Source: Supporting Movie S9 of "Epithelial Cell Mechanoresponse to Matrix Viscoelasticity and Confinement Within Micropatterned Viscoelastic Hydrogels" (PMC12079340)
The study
The authors make polyacrylamide hydrogels whose stiffness and stress relaxation can be set independently, coat them with fibronectin either evenly or as narrow lines, and test how single MCF-10A human breast epithelial cells spread, adhere and migrate on them.

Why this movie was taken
It is one of four matching movies, one per gel type (soft or stiff, elastic or viscoelastic), used to look at actin movement near the cell edge. This one shows a single untreated MCF-10A cell on the stiff elastic gel (Young's modulus about 3 kPa, little stress relaxation), without line patterning. The only signal, shown in grey, is SPY555-FastAct, a live dye that the authors use to label fast-polymerizing actin filaments. Single panel, confocal fluorescence, 40x oil objective. Images were acquired once per second for 2 min; the file holds 34 frames, so not every time point may be present. The printed clock (mm:ss) runs from 00:00 to 01:59. Scale bar 10 µm.

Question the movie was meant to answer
How is actin distributed in a cell on this gel, and how, where and in which direction does it move over two minutes, particularly at the cell edge?

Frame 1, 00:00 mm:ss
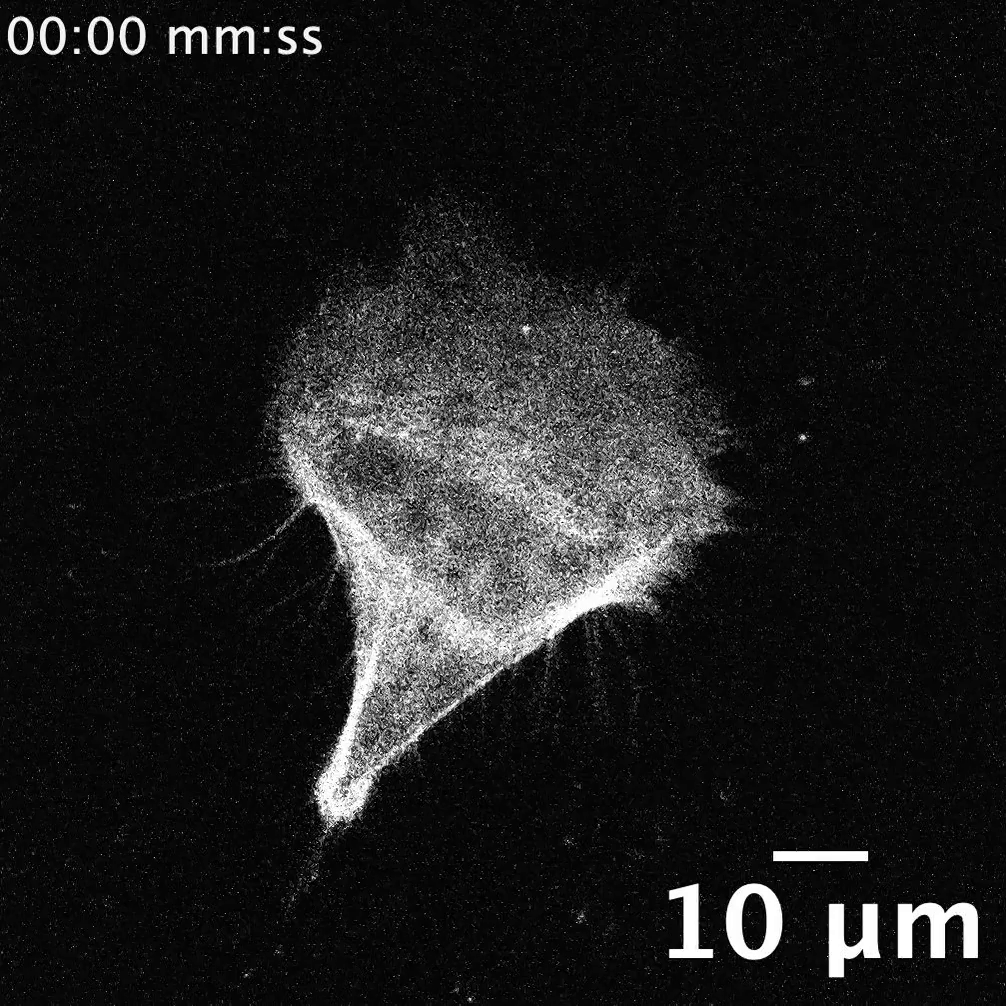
This MCF-10A cell moves by dividing labour within one actin network. In migrating epithelial cells generally, Arp2/3-driven polymerization pushes a thin front outward, integrins grip the fibronectin, and myosin II pulls on actin bundles to draw up the rear. On this stiff elastic gel, adhesions pull against a substrate that stores the load rather than relaxing, so tension should be sustained. The movie asks where SPY555-FastAct-labelled actin sits and which way it moves over two minutes, at a time scale suited to edge protrusion and retrograde flow rather than whole-cell travel.

The cell already looks polarized. A broad, dim, ragged-edged sheet with short spikes, probably lamellipodium and lamella, fans out opposite a narrow tail. Actin is concentrated along the two concave flanks, which converge on the tail; such inward-curving edges are typical of contractile bundles strung between adhesions. The tail ends in a dense actin knob, probably a rear adhesion site or a swelling of contracted cortex. Thin fibres beyond the flanks and tail resemble retraction fibres, left where membrane stayed attached as the edge withdrew, which suggests earlier retraction on this side. The direction of migration and whether myosin is active cannot be told from one frame.

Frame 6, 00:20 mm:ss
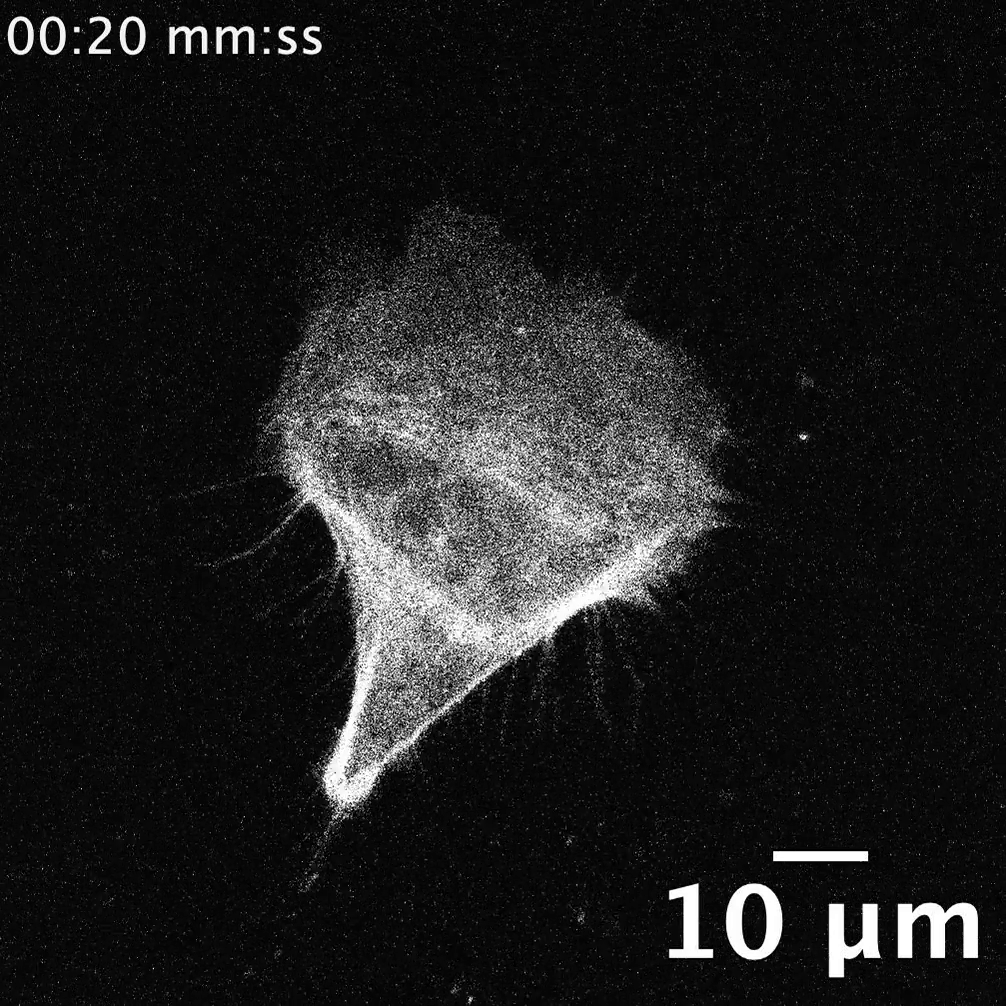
The cell is drawing in its rear while starting to protrude at one shoulder of its front. The actin knob at the tail tip slides roughly 1.5 µm toward the cell body in 20 s, gradually rather than in one snap, and the flank fringed by short parallel fibres shifts slightly inward near the tail. Beyond the knob, a thin strand persists and is exposed further as the knob withdraws, supporting the retraction-fibre reading: membrane stays pinned to the fibronectin while the cortex pulls away. The knob is therefore more likely contracted cortex, perhaps with sliding adhesions, than a fixed anchor.

Myosin II pulling along the flank bundles would explain this smooth motion, although release of rear adhesions under stored tension would look similar. At the front, very faint actin spreads about 1.5-2 µm outward at the shoulder away from the fibre fringe, probably a thin lamellipodium, while the central apex holds or slips back slightly. Just inside the lateral edge below that shoulder, a curved actin band becomes visible, perhaps a forming transverse arc. Protrusion has therefore begun, but off the tail-to-apex axis.

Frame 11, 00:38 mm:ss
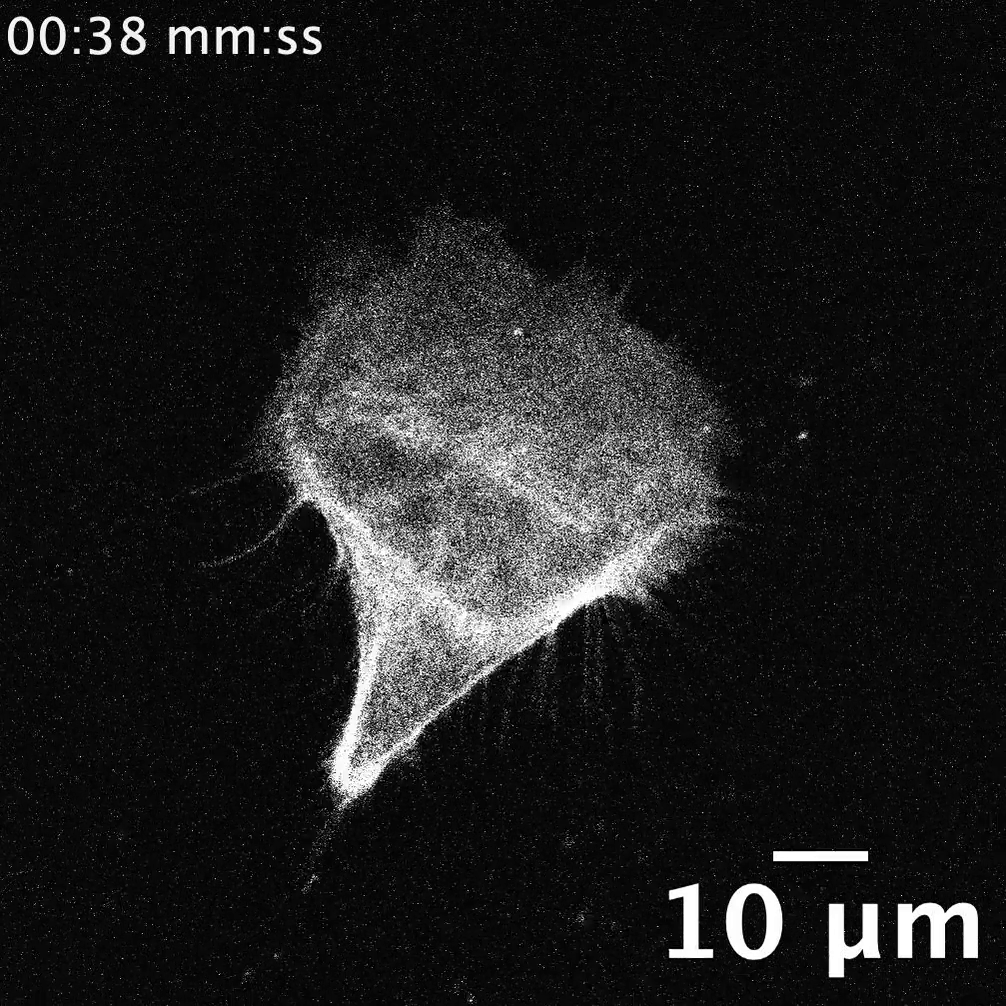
The cell keeps gathering in its rear, only slightly more slowly, and the tail tip changes shape as it goes. The tip outline moves about 1.1 µm toward the body in 18 s, against roughly 1.5 µm in the previous 20 s; the densest actin within it almost stalls after about 00:30. The rounded knob narrows into a tapered wedge, and the nearby fibre-fringed flank moves slightly inward. The far end of the trailing strand shifts by no more than a few tenths of a micron, consistent with membrane still pinned to the gel.

Contraction of the flank bundles probably draws knob actin into line with the load. Partial cortical disassembly could also shrink the knob, and FastAct intensity alone cannot separate these.

The front is reshaping rather than holding still. The faint shoulder gains nearly another micron while the apex recedes by up to about 1 µm, and faint actin creeps out at the lateral corner below that shoulder. The curved band inside that lateral edge sharpens and drifts inward at roughly 1.5 µm/min while the edge beside it does not retreat, as centripetal arc flow would look. The actin arc bordering the cell body moves the other way, about half a micron frontward.

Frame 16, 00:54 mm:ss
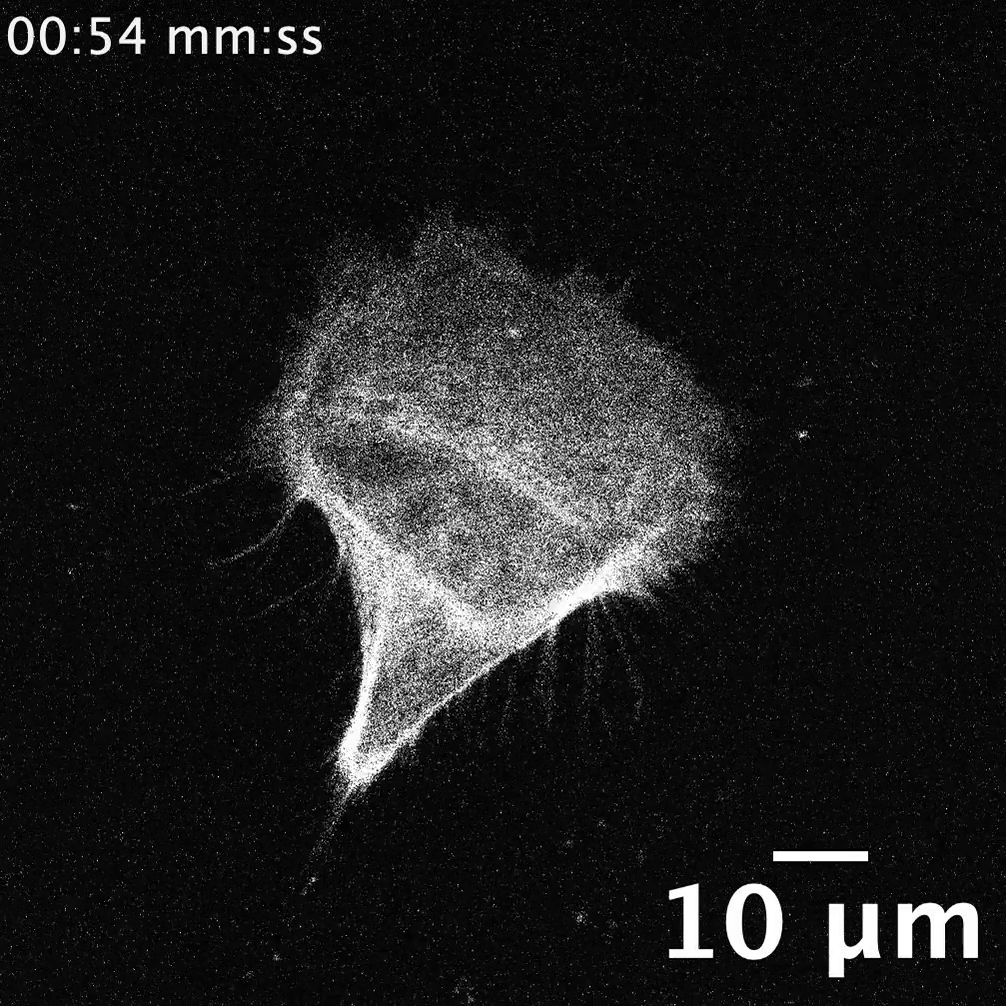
The cell continues its rear retraction at nearly the same rate. The tail tip moves roughly 1.2 µm toward the body in 16 s. The newly uncovered part of the strand carries FastAct signal nearest the tip and tapers outward, as expected if membrane and some cortical actin are drawn out behind a retreating tip still tethered to fibronectin.

The spot near the strand's far end has crept about half a micron away from the cell since the start, and another spot beyond it has moved similarly, while spots farther from the cell hold still. The gel under the tail is therefore probably springing back as rear traction falls, which fits an elastic substrate and attachments that yield little by little. The two flank bundles still converge on the tip without obvious fading, so a continuing pull along them remains likely.

The front's apex dips slightly further, whereas faint actin spreads about 1 µm at the lateral corner below the shoulder and begins to appear at the upper part of the opposite corner. The curved band inside the first lateral edge keeps moving inward, and the arc beside the cell body advances about another half micron frontward. Protrusion is thus turning sideways.

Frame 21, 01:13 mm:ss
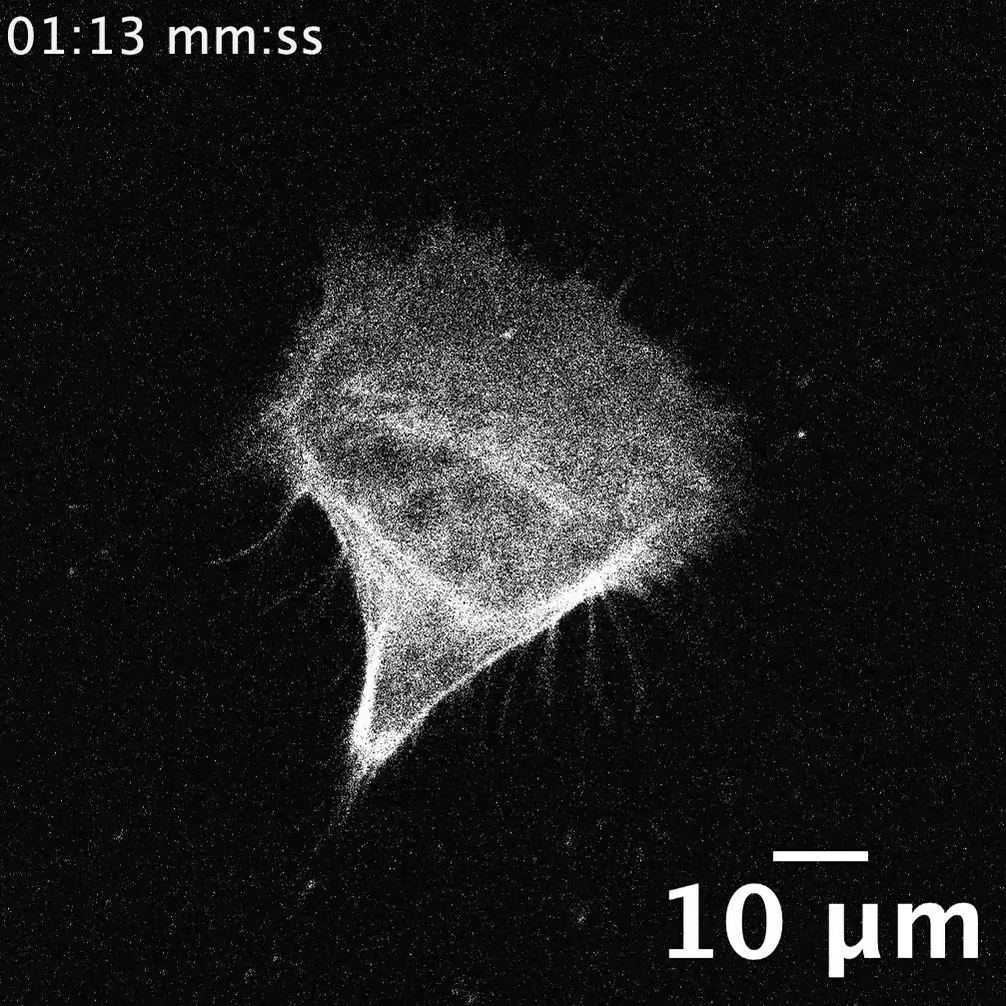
The cell reels in its rear somewhat faster than before, near 6 µm/min: the tail tip moves almost 2 µm toward the body over 19 s. Both flanks now draw inward near the tip, so the tail narrows as well as shortens. Their FastAct-rich bundles stay bright while they move, which fits continued actomyosin contraction better than loss of rear actin, although neither myosin nor adhesions are labelled.

The tether behind the tip is changing too. FastAct signal spreads into a broader, frayed cone next to the tip, while the thin outer strand becomes faint and patchy. The small spot at its old end does not follow the tip; it has eased a further few tenths of a micron outward, so load on that site is probably still falling. Cortical actin is probably withdrawing or disassembling from the strand, though a break cannot be excluded.

The front is redistributing its protrusion: the apex recedes by about half a micron to a micron, the shoulder gains about a micron, and faint actin extends about 1 µm at both lateral corners. The curved band inside the lateral edge still drifts inward, while the arc and the dark cell body behind it move frontward together.

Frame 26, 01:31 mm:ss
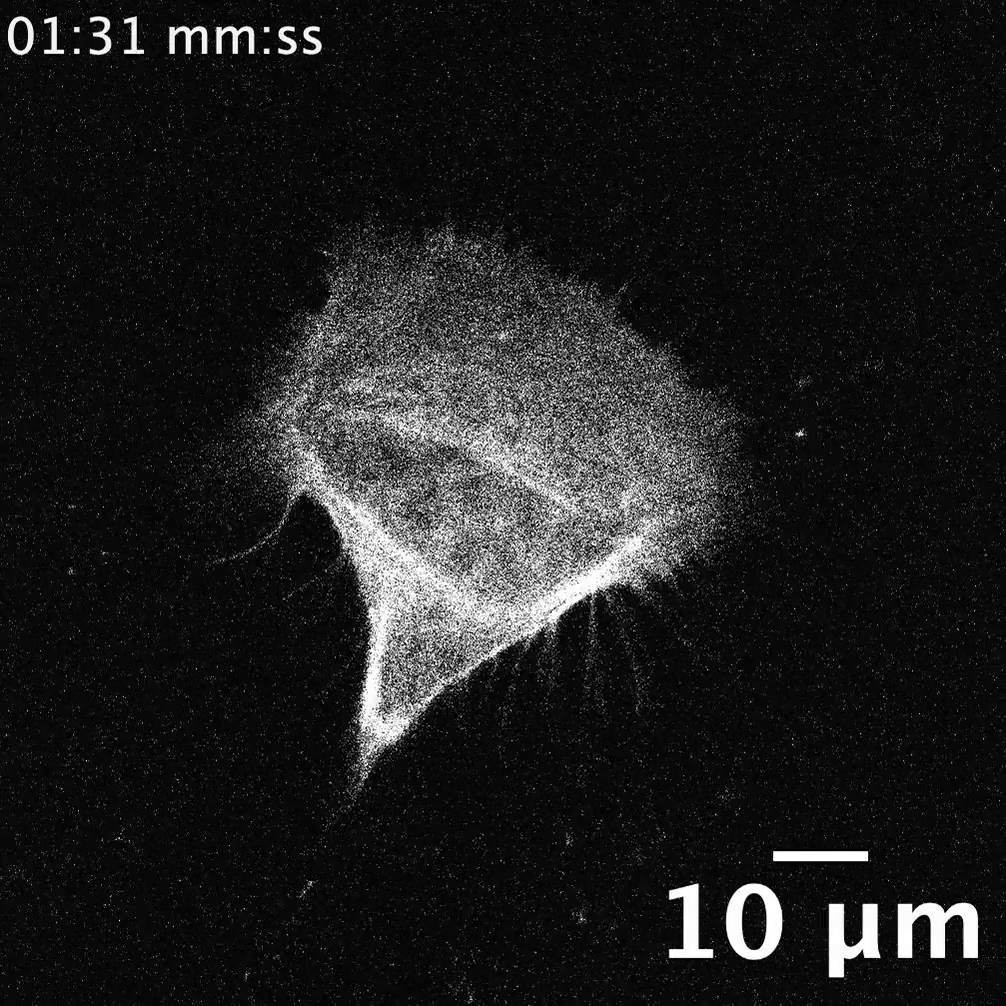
The cell is still shortening its rear at the same rate, but the tail tip is changing form. The point where the two flank bundles meet moves almost 2 µm toward the body in 18 s. The tip becomes blunter, and its densest FastAct signal gives way to a broader, slightly dimmer patch across the junction. The bundles above it stay bright, so the pull probably continues while actin at the tip itself loosens, spreads or partly disassembles.

A short frayed stalk still trails behind the tip. The spot at the strand's old far end has not followed; its slow outward creep, about 1 µm in total, is now levelling off. Little pull from the retreating tail probably reaches that site any longer, whether or not the faint stretch between is intact.

The cell is meanwhile spreading sideways. A faint, soft-edged veil of actin reaches roughly 1.5 µm further at the corner below the shoulder, and one begins to extend by about 2 µm at the opposite corner. Fixed spots and retraction fibres stay sharp, so a focus shift is an unlikely cause; thin lamellipodia or ruffles are likelier. The apex recedes only slightly. The arc beside the cell body sharpens and moves another half micron frontward, apparently carried with the body.

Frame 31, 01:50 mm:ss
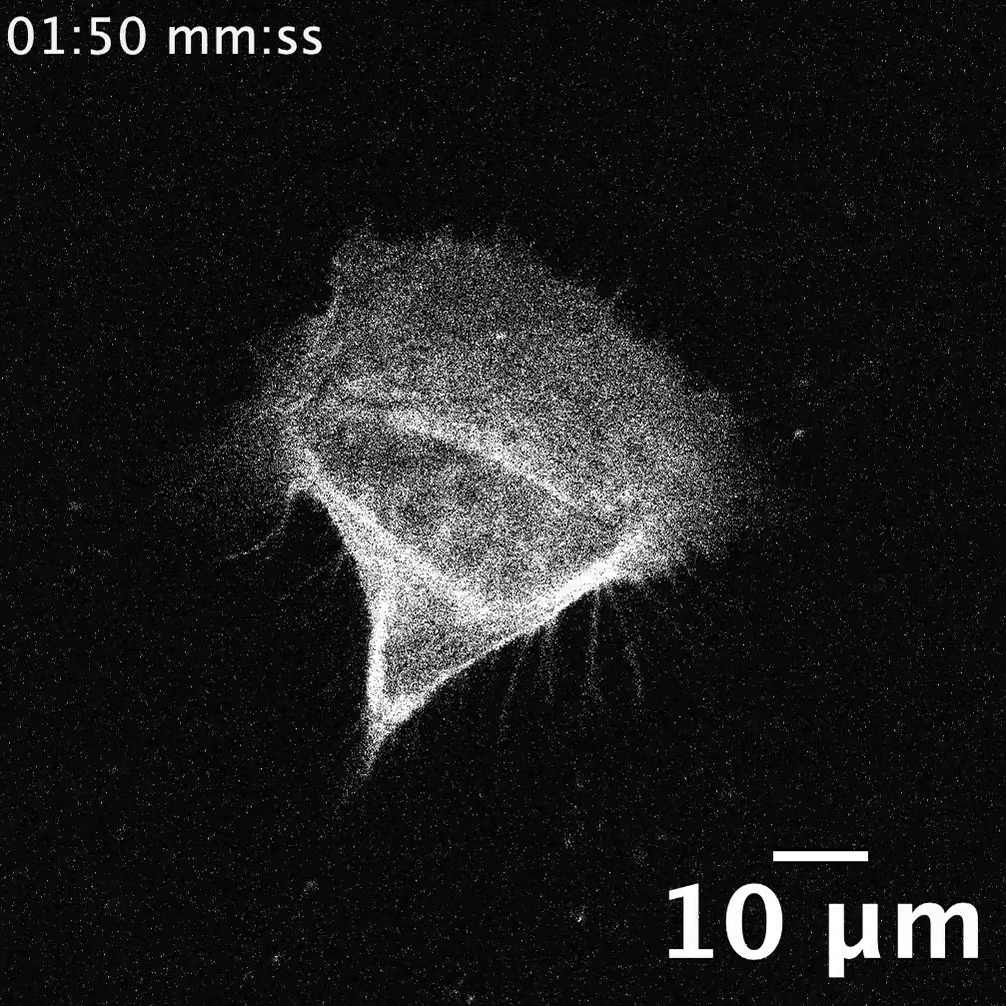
The cell keeps hauling in its rear. The flank junction travels almost another 2 µm toward the body in 19 s, close to the recent pace, bringing the total to roughly 9-10 µm. The frayed stalk appears to shift inward with the junction, though by less, so its actin is probably still coupled to the retracting cortex while some attachment drags on it. The spot at the strand's old end dims in this single frame, most likely from noise, and no longer creeps outward, so the gel there has probably finished recoiling.

FastAct signal at the junction has not faded further, and both converging bundles remain strong. This weakens my suggestion that actin there was disassembling and favours an intact contractile rear.

The shoulder corner of the front looks denser and more sharply outlined and has stopped advancing, perhaps as its actin consolidates or ruffles, while the apex recedes another half micron or so. The veils at the two lateral corners continue outward, by about 1 µm on the shoulder side and 1-2 µm opposite. Protrusion is therefore active at the sides while the front between them flattens. The arc and cell body edge forward another half micron, and retraction fibres along the fringed flank persist.

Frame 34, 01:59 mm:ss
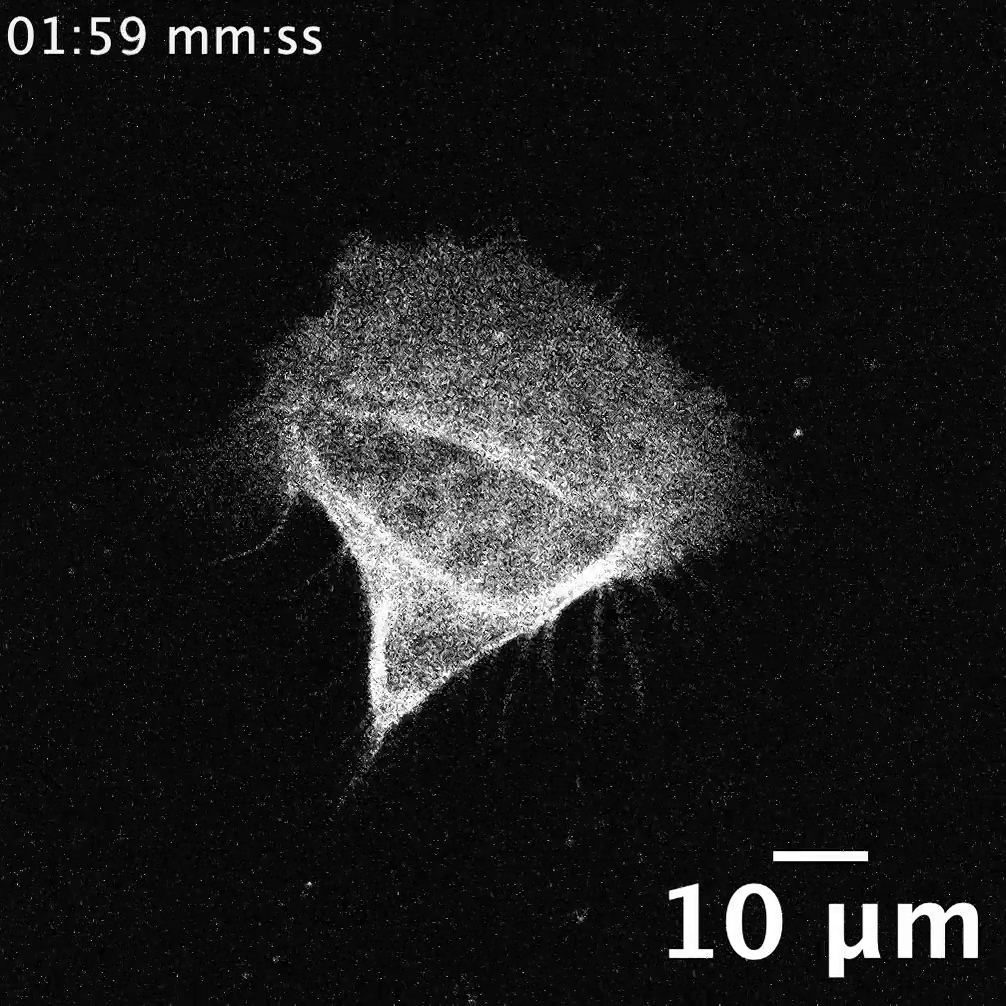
The cell is still retracting its rear as the recording ends: the flank junction moves roughly another 1 µm toward the body in 9 s, close to its recent rate. The flank bordered by the many retraction fibres draws inward, and the opposite flank follows close to the tip but barely moves higher up. Both bundles keep their FastAct signal, so sustained actomyosin tension remains the likeliest driver.

The stalk now narrows into a thinner strand whose outer end hardly moves, so the retreating junction is probably stretching it against remaining attachment. This tempers my last reading that the stalk was being drawn in. The spot at the strand's old end stays where the recoil left it.

The front's central edge gains no ground and the arc beside the cell body does not shift measurably in this short interval, but faint actin still spreads at both lateral corners. Over two minutes this cell's actin moves in three ways: rear cortex travels toward the body, the sheet's lateral actin drifts inward from the edges at about 1-2 µm/min, and new thin protrusion appears at the sides. The inward drift is consistent with retrograde flow, though narrowing of the whole cell could contribute, and flow behind the central front is still unresolved.

